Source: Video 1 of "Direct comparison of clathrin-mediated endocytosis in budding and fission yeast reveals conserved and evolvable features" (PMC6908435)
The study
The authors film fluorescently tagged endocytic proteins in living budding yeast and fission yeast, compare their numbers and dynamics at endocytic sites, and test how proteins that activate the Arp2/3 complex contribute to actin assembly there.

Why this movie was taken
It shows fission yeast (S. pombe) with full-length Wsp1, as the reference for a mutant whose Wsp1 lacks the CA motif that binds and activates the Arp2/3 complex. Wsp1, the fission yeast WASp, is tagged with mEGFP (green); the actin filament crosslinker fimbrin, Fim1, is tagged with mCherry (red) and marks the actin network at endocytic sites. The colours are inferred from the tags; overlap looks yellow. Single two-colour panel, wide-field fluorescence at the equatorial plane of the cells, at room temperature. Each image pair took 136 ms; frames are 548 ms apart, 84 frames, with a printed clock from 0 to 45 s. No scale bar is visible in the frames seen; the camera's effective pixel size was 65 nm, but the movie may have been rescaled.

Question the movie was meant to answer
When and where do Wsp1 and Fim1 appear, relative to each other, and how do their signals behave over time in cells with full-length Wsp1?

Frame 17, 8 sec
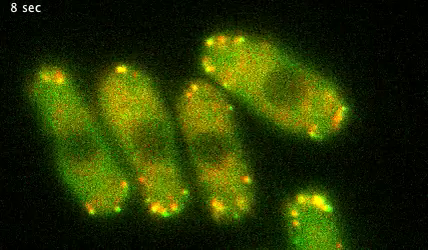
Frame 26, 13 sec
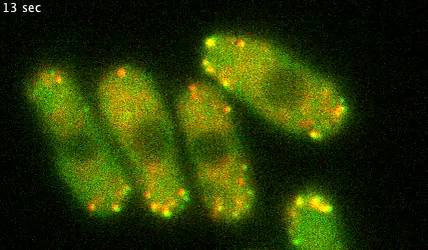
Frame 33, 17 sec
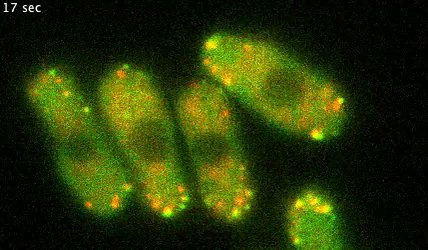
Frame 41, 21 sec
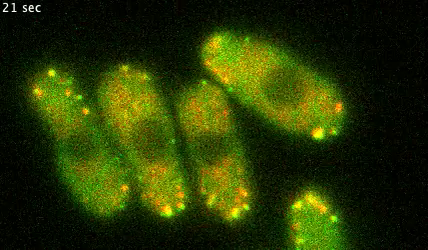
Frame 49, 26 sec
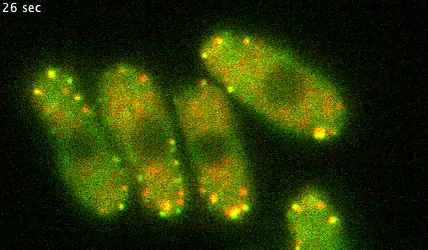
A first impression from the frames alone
A zone of repeated assembly slides along the membrane toward the tip. Frames: the bright lower-edge focus forms near 7 s. Its centre shifts gradually tipward through 33 s while the cell outline stays nearly still. Small Wsp1-rich spots appear on its tipward side (about 19-24 s), and the focus then elongates that way. Fresh Wsp1 appears still nearer the tip from about 35 s, and by 43-45 s the bright Fim1/Wsp1 cluster is on the tip itself while the original position is nearly empty. The notes treat this as a stationary cluster of overlapping sites. Inference: sites may start preferentially on one side of active ones, giving a slow directional wave rather than random reuse. Possible causes are a moving Cdc42 or PIP2 domain, spread of coat factors, or local inhibition left behind. Chance ordering of a few sites could produce the same path.

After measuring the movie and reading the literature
Bright endocytic cluster appears to slide tipward
In one of four fully visible fission yeast cells a bright group of endocytosis sites creeps about half a micrometre toward the cell end; fixed neighbouring sites firing in turn can explain it, but across this one movie very close follow-up sites did start on the tip side more often than shuffling predicts, which the other three movies do not repeat.

Tests that came out against a plain 'chance' reading come first. A direct test of whether new Wsp1 sites start on the tip side of recent neighbours, missing from my first draft, is positive at short range in this movie: 18 tipward against 4 away on traced outlines, 11:3 after removing likely track fragments, 19:7 with hand-drawn outlines, 19:11 by straight distance to the tip. It weakens at longer range, was chosen among several windows, and pairs share sites. Three other movies show none (7:7, 34:26, 32:28, all at shuffle means), but they are mutants or carry Myo1, so wild-type Wsp1 has no replicate here. A test with active Cdc42, lipid or coat markers cannot be run.

Fission yeast cells take up membrane at many short-lived sites crowded at their ends. The first reader saw one bright focus creep toward a tip and proposed a directional wave.

The creep is real, at one of eight outlined cell ends. A fitted blob moves about 10 pixels, roughly 0.6 um, in 26 s, in both Wsp1 and Fim1, while the cell drifts no more than 0.3 pixel. New Wsp1 spots then appear nearer the tip.

The focus is probably not one travelling object. It lasts about 28-30 s against 10.6 s for a single patch, is wider than isolated spots and has two lobes early on. Four motionless spots fit about as well as one moving blob, though fewer do not, and four have more freedom. Local order is not one-way: a site ahead at x=335 starts before those at 319 and 317, and its actin drifts back. A weak spot returns to the original position. Seven local onsets give two-sided p=0.11, and this end adds only 2:2 to the short-range count, so the movie-wide excess does not come from the zone that prompted the claim.

My reading: a composite of several ordinary sites (about 88%), in an order more likely chance than directed (about 70%). The mechanism is untested. Whether tip-side ordering is general in wild-type cells cannot be told from one movie; I put it at 15%.

Fig 8C projects this field over time, losing order, and Fig 7 supplement 2 follows single patches; I found no report of initiation order. The nearest papers opened link endocytosis to Cdc42 cycling or model travelling Cdc42 zones under altered conditions; the passages read do not order neighbouring sites.

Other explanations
(a) Real tipward ordering of site initiation (slowly moving permissive Cdc42, PIP2 or coat domain, or tip-side bias): for - smooth early shift; short-range tipward excess, 18:4, 19:7 or 19:11 by three position measures; against - focal end adds only 2:2 at short range, non-monotonic local order, 0 of 3 other movies, fades at longer range or window (1-8 s on traced outlines 16:12, p=0.35), no marker of any domain; about 18%. (b) Tracking artefact behind the excess: internalizing patches or blob wobble re-detected as new onsets, or edge curvature; for - fragment filter lowers 18:4 to 11:3; against - excess persists after filtering; unresolved. (c) Triggering by neighbouring patches or actin debris: no excess of close pairs in 4 of 4 movies (p 0.69, 0.79, 0.36, 0.15), a test that is weak for fixed hot spots; about 5%. (d) One giant patch sliding, or tangential motion of internalizing networks: single patches in the paper move a few hundred nm after invagination, so this may add to the late Fim1 shift; duration and lobes argue against it as main cause; about 6%. (e) Drift, cell movement or file artefact: <=0.3 px; about 1%. Slow tilt not testable.

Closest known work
Nearest opened: PMC11259211 (keyword passages) - Fim1-marked endocytosis removes Pak1 at cell ends and allows Cdc42 to return; same link of polarity and endocytosis at tips, but nothing on order of neighbouring sites in the passages read. PMC7464287 (passages) - Cdc42 model with a travelling zone only when tip bias and one GAP are removed; no endocytic sites. PMC11437197 (passages) - endocytosis placed as a Gaussian around Cdc42-GTP; no sequential initiation. PMC7707826 (keyword passages) - Wsp1/Dip1 synergy; nothing on neighbouring sites found. PMC6908435 (source, opened) - single-patch timing used here. What would be left as new: a short-range tipward order of Wsp1 onsets, seen only in this movie and unconfirmed. Cofilin-severed filaments seeding new patches and dip1 mutant work are memory leads; searches did not return them.

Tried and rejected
Withdrawn: my first draft said no preferred direction was found; the tests then run measured chains and step consistency, not tipward sign. The sign test was then run. Per end-side ordering: rho of onset time with tipward position ranged from -0.8 to +0.8 over 13 end-sides, and the largest is expected by chance (p=0.57). Power: injected tipward order in a quarter of end-sides was found 75% of the time. Moving the assumed tips by up to 10 px: short-range p<0.05 in 100% of trials, 20 px range in 63%. Other windows by straight tip distance: 8 of 9 not significant. Traced outlines of videos 2-4 merged neighbouring cells (picture), so those results are discarded; a check uses hand-drawn capsules, and the tangled video 3 cells stay approximate. Long-track list not used: fifth-cell tracks were misassigned. Two- and three-site static fits worse than a moving blob. Linking merges sites inside the focus (track frames 9-40), so local onsets are under-counted. The injected 7-site wave sat in empty field, testing the algorithm but not detection in a crowded tip.

